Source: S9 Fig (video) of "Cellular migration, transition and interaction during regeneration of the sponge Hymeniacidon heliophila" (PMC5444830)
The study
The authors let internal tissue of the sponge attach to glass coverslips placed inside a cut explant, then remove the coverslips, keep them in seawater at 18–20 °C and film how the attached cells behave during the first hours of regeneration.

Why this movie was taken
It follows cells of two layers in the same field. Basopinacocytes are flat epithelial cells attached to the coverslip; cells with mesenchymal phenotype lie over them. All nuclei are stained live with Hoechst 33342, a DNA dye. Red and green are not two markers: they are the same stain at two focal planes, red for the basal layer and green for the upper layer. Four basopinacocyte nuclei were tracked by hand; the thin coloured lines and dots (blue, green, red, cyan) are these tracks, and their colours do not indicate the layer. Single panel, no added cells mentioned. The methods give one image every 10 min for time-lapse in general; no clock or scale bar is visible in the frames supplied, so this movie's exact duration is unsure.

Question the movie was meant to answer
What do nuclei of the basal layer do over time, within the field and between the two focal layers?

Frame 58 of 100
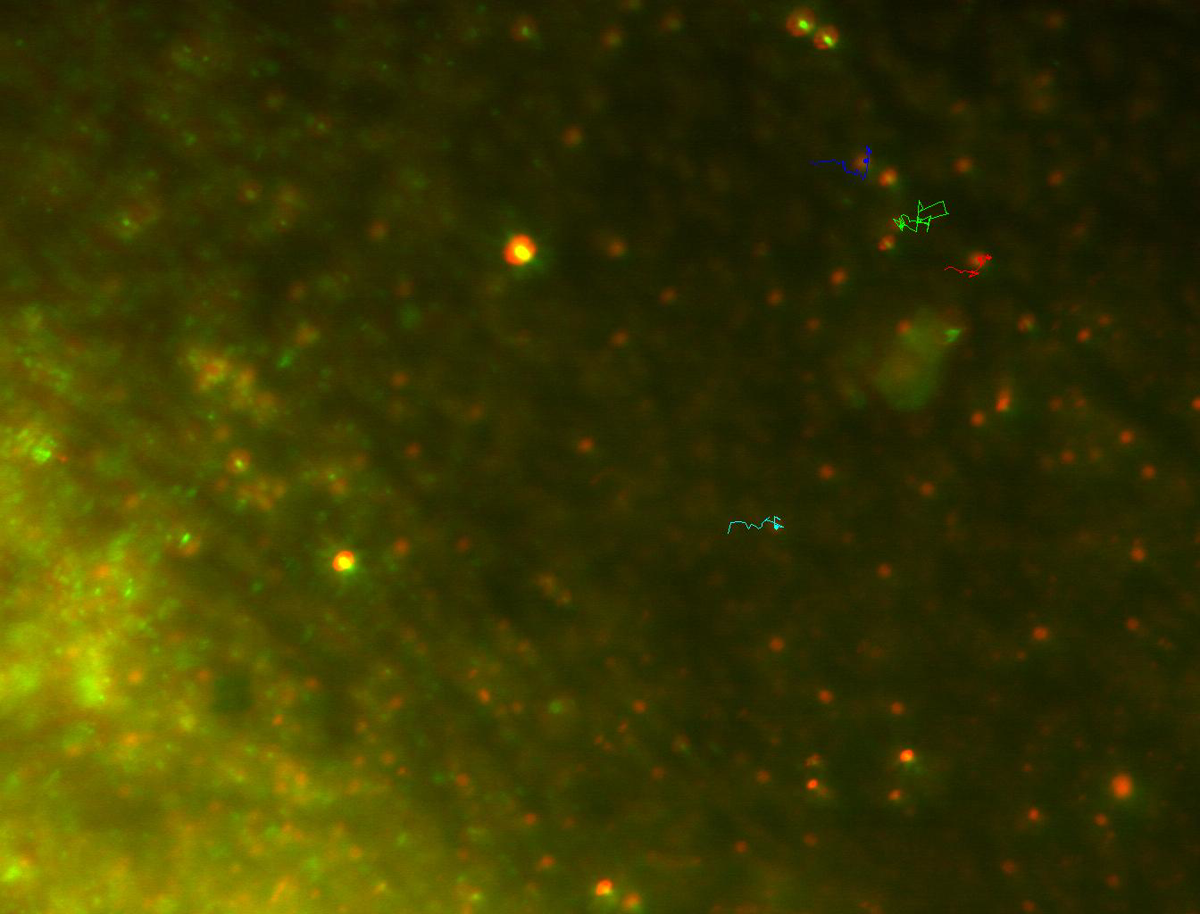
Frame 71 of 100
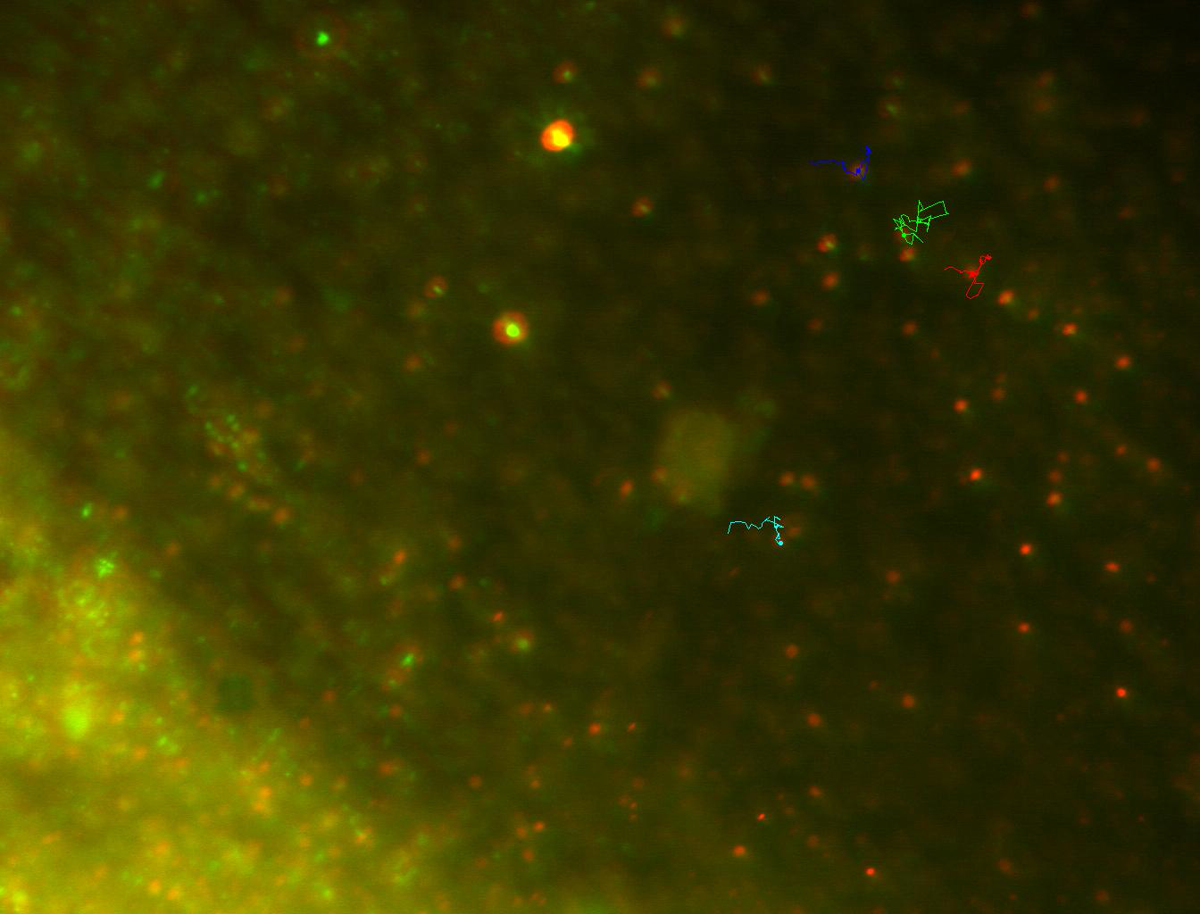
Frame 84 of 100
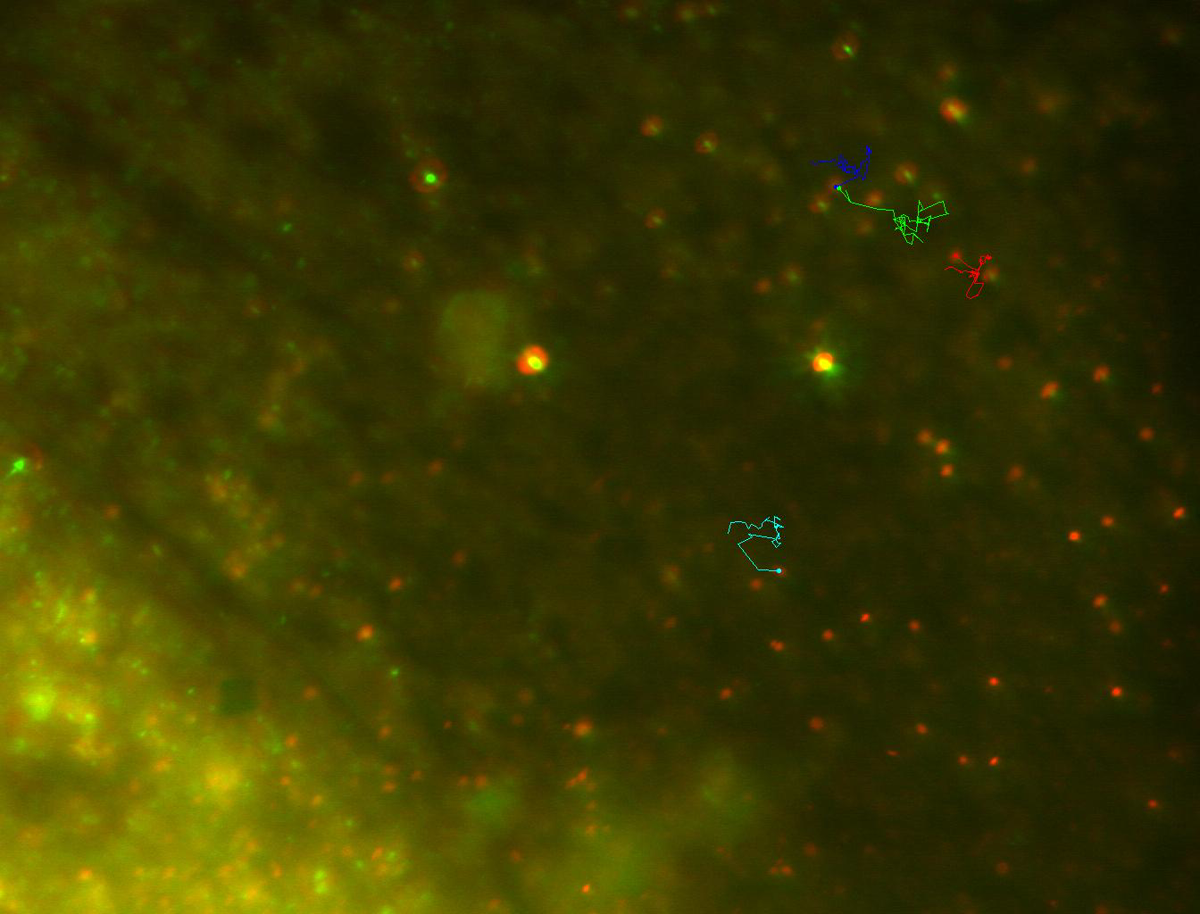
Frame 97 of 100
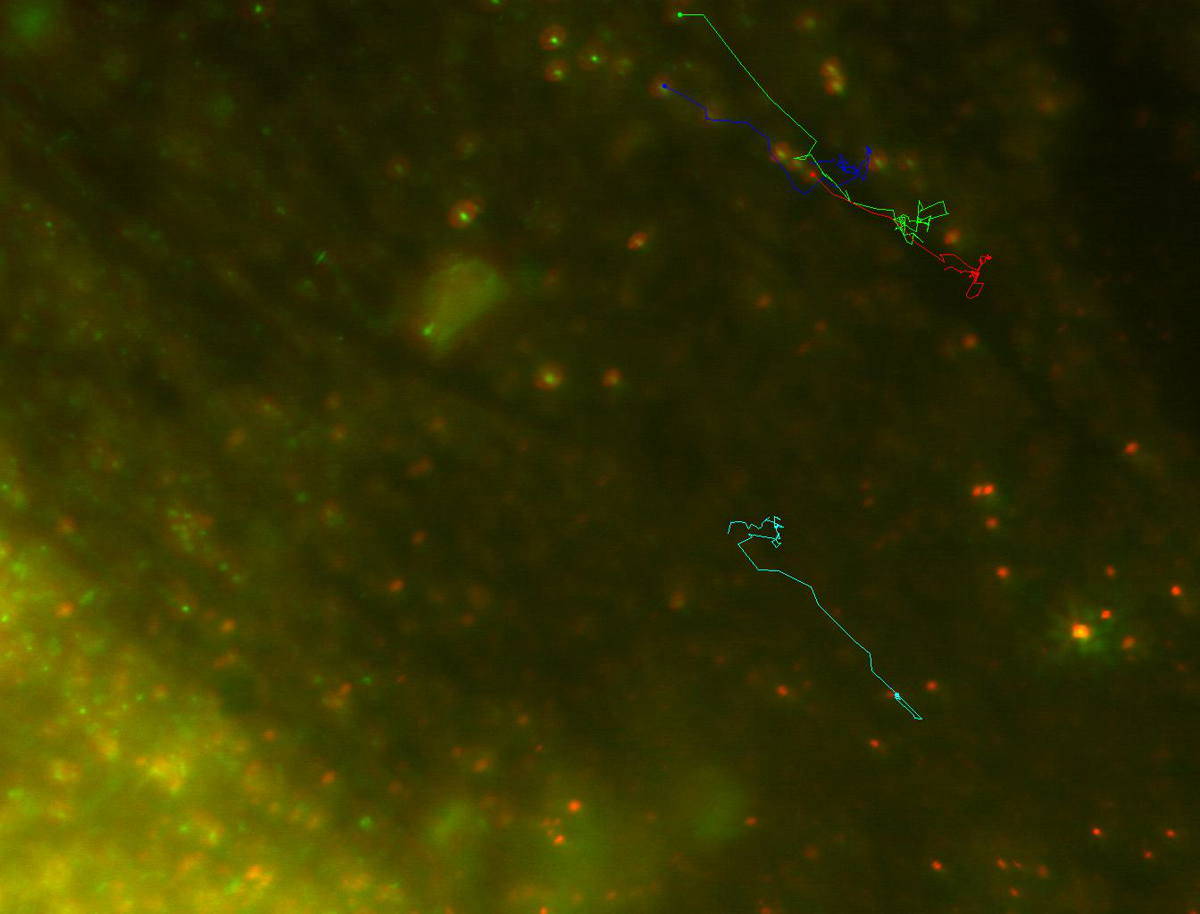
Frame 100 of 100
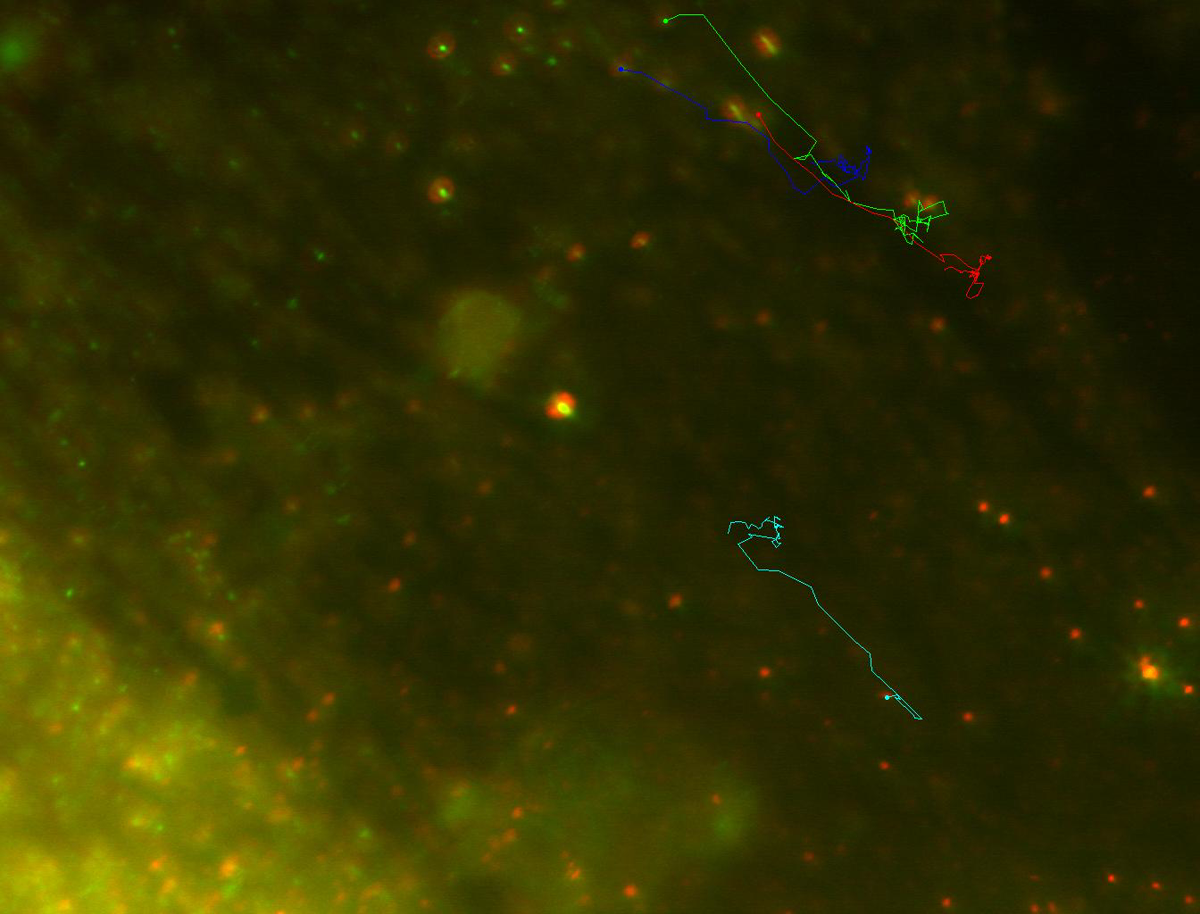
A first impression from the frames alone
Basal nuclei run apart along an axis parallel to the mass border, roughly perpendicular to the withdrawal of the tissue. Seen: nuclei around the upper tracks run one way and those around the isolated track the opposite way, opening a nucleus-poor area. Both runs lie roughly along the border of the mass, while the mass and the covering haze withdraw roughly across that axis. Nuclei near the mass barely move, so drift is excluded. Inference: stretching at right angles to a contraction, crawling along aligned fibres, or a sheet pulled between two anchored sites would each give this geometry. It resembles extension along one axis more than an isotropic opening.

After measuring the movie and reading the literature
Basal sponge cells part in two groups
Near the end of one 16-hour film of regenerating sponge tissue, the fast-moving cells of the bottom layer split into two groups that leave in opposite directions, roughly along the edge of the dense tissue; why they do so is untested.

The cause is untested: the films have no membrane or fibre label, no cuts and no inhibitors, and no other opened movie has labelled nuclei. What follows concerns one field of one explant.

The separation itself is seen. I tracked basal nuclei and kept only links made both forward and backward in time. In frames 91-100, 24 of 25 fast nuclei are sorted by side: ten go up-left from one side, fourteen go down-right from the other, and one is out of place. The velocity gradient along the axis is +0.017 per ten-minute frame; across it there is no measurable strain. In frames 82-91 the gradient is half as large and the motion mostly one-sided, 15 of 18 going down-right. The two runs are thus not one symmetric event. Nuclei become scarcer in the opening zone. The axis, 121-133 degrees, lies within about 20 degrees of the mass border, although 8 of the 25 late fast nuclei lie off it.

Two details of the first account fail. Nuclei near the mass do move, and the mass withdraws slowly and obliquely rather than cleanly across the axis.

I first read this as individual cells crawling both ways through one another. A stricter test went against it: in frames 91-100 only 3 of 27 close pairs move oppositely, where random mixing predicts about 14. The late cells move as two coherent groups. Earlier, in frames 64-75, a weaker shared axis exists and neighbours are mixed as chance predicts, so sorting seems to arise late; this rests on 16-19 fast nuclei per window.

The best reading is that two groups withdraw along the stream toward two sites, perhaps clusters outside the field. Crawling, pulling by the sheet, and carriage by the upper layer remain open. A step and a smooth gradient fit the fast nuclei equally well (R2 0.74 and 0.69), so tearing and stretching are not told apart; slow nuclei are less ordered. Stretch by transverse contraction is less likely, since no shortening across the axis is measured.

The source paper plots the four opposed tracks in Fig 12 but comments only on their focal layer. It reports basal cells joining streams and growing basal gaps, aligned streams in Fig 8 and elongated separated cells in Fig 13. A 2026 paper on the species describes migration toward one or two clusters. The finding is therefore a counted instance of expected behaviour. New are the two opposed basal groups and their late coherence. A wider field with nuclear and membrane label, in several explants, with cuts and myosin inhibition, would decide the cause.

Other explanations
1. Individual two-way crawling along aligned fibres: 15% as sole cause. For: a shared axis with both directions already in frames 64-75 (axis 115-129 deg; 6 NW / 10 SE and 8 NW / 11 SE; near pairs mixed as chance). Against: 3 of 27 near pairs opposed late; no fibres labelled; green texture is already at 140-160 deg at frame 10, probably optical. May describe the earlier phase.
2. Passive carriage by the overlying stream: 20%. For: a bright loose or upper cell moves SE with basal nuclei in frames 85-99; coherence of neighbours. Against: nothing decisive; upper-layer velocimetry was too noisy.
3. Stretch at right angles to contraction of the mass: 10%. For: the mass front recedes late; axis lies near the border. Against: no shortening is measured across the axis, and the mass moves 1-2 px/frame against about 9-10 for fast nuclei.
4. Artefact (drift, linking error, nuclei leaving focus): under 5%. Against: simultaneous opposed runs seen by eye, strict two-way links and shuffled-time controls. Loss of focus could add to the falling counts.

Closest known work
Nearest opened besides the source: PMC13582140 (2026, same species, passages read). Same: collective migration toward one or two primary clusters, streams to the nearest cluster, gaps tied to collective migration. Different: no basal nuclear tracking, no opposed groups or axis. Source PMC5444830 (opened): same movie and four tracks; basal cells in flow. Left as new: a count of two opposed basal groups, late neighbour coherence, and no measurable strain across the axis. Abstracts only: PMC4556153 (Halisarca regeneration, transdifferentiation; no flow axis), PMC13469578 (holes in cell monolayers from nematic order and collective motion; model of vertebrate cells), PMC10372565 (fibroblasts on ridges). Costa et al. 2020, cited in PMC13582140, was not found or read.

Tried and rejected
Early linkers lost fast nuclei; a check's principal axis of 98-115 deg and a check's 10 fast tracks (axial p 0.09 in 80-100) are superseded. Velocimetry of both planes: peaks too weak for the upper layer. Green texture orientation: constant from the start, likely optical. Border threshold unstable at frames 70-80, used only for 85-100. S4 velocimetry near chance. Claim of strong convergence in 74-83 dropped: fragile under reversed linking and not significant with strict tracks. Counter-streaming of neighbours as main cause dropped for frames 91-100: loose tracks gave 32-43% opposed near pairs, strict tracks 3 of 27. In loose tracks variance anisotropy was also raised in shuffled time (ratio 2-6), so it is not used as evidence.

